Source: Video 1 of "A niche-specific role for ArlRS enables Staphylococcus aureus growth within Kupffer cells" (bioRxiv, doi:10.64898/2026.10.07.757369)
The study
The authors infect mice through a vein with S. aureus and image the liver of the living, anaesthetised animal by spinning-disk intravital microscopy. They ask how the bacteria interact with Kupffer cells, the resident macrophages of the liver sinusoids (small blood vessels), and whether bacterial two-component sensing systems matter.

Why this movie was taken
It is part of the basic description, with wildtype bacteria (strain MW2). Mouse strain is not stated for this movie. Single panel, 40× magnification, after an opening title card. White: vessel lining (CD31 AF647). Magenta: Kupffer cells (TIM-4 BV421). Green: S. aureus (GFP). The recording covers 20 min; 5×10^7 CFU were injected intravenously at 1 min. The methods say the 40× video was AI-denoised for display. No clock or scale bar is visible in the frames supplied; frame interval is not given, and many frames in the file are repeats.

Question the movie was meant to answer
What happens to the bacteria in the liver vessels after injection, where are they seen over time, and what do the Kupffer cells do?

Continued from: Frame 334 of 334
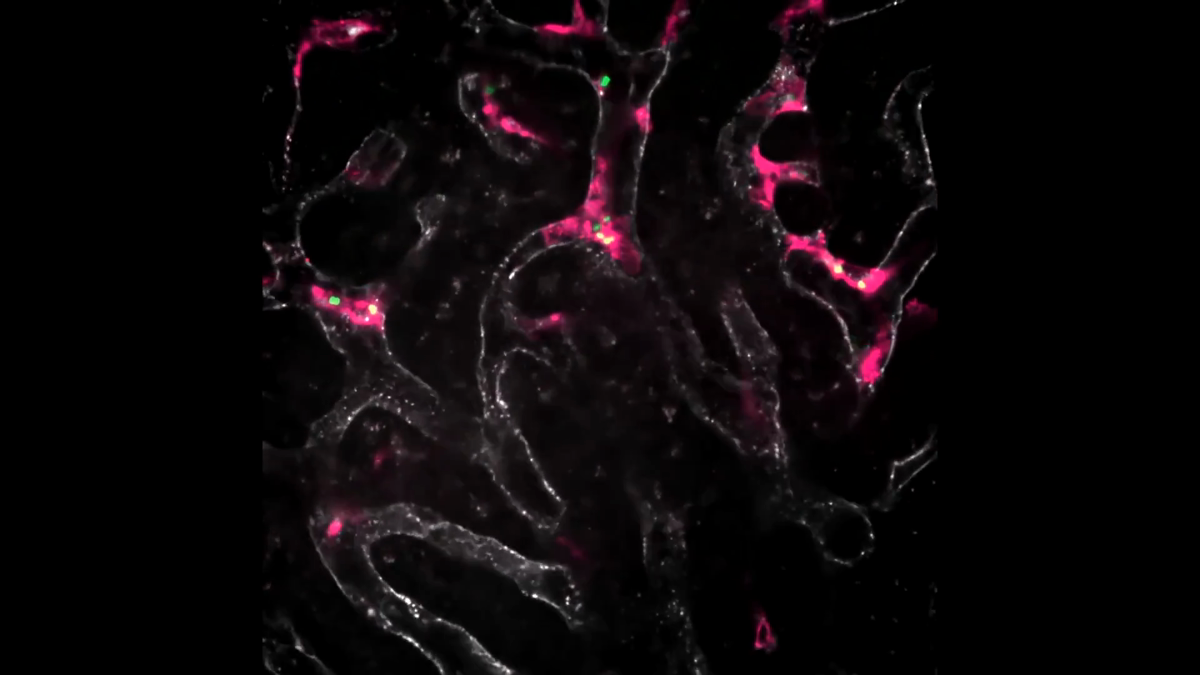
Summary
Kupffer cells act as the liver's fixed blood filter, holding receptor-bearing membrane in slow sinusoidal flow. With no clock, times are file frames; if the 142 distinct images span the 20 min evenly, they are about 8.5 s apart and injection falls near frame 132. At 121–136 no GFP-positive bacteria are distinguishable, while probable leukocytes crawl past. A faint, doubtful spot appears in one image at 138. From 141–145, about a minute after injection, cocci stop on or beside several TIM-4-positive cells, and by 180 membrane has extended around some; two clusters shift along a cell before stopping (177–180, 184–189). By 213, the left, central and lower right cells hold GFP within their outlines, probably through receptor binding and actin-driven phagocytosis. A later clump lands on an upper right process at 238, is covered by about 262 and fades near 283–289, as the focus shifts. Other cells keep bright GFP while reshaping, and the central cell shows several distinct spots again by 331. A last bacterium appears on the upper sinusoid wall at 330 and remains at 334.

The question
The movie answers this partly. Where the bacteria go is fairly clear: most lasting GFP is on or within TIM-4-positive cells (180, 213, 289, 334), whereas spots on bare endothelium or in open lumen (such as 145, 177, 180, 225) last one image. Exceptions are a spot held off an upper Kupffer cell beside a leukocyte, then lost (172–202), a faint spot beside the upper left Kupffer cell (141–172, and again from 213 to the end) and the late wall spot (330–334). The Kupffer cells catch, apparently engulf and retain bacteria; the stepwise enclosures at 145–174 and 238–262 are the best evidence. The study's companion movie, with far fewer arrested bacteria after Kupffer cell depletion, supports their role. One optical plane cannot prove internalisation, and GFP cannot establish killing or survival. Capture efficiency is unmeasured, and two-component systems are untested because only wildtype bacteria appear.

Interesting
1. Bacterial load is uneven: the left, central and lower right cells hold bright spots, while the upper left corner and lower left cells show none at 334. Local flow or receptor level could decide this. The difference is clear in this plane, its cause speculative. Whole-cell stacks with flow tracking and CRIg staining would test it.

2. GFP dimming after capture is not a one-way loss: the lower right cell's first cluster dims near 187 and is bright again by 231, and the upper right clump's final drop coincides with a field-wide focus change (286–288). Quenching in acid phagosomes remains possible but is not needed. Volumetric imaging of bacteria carrying a pH-sensitive dye and a pH-stable reference would separate these; viability needs its own assay.

3. Kupffer cells form cups and sheets without visible GFP inside (central cup, closing by about 195; right-hand sheets, 312–331). This could be macropinocytosis or renewed sampling. Reshaping is moderately certain, its function a guess. Fluorescent dextran, mock injection and actin or PI3K inhibition would test it.

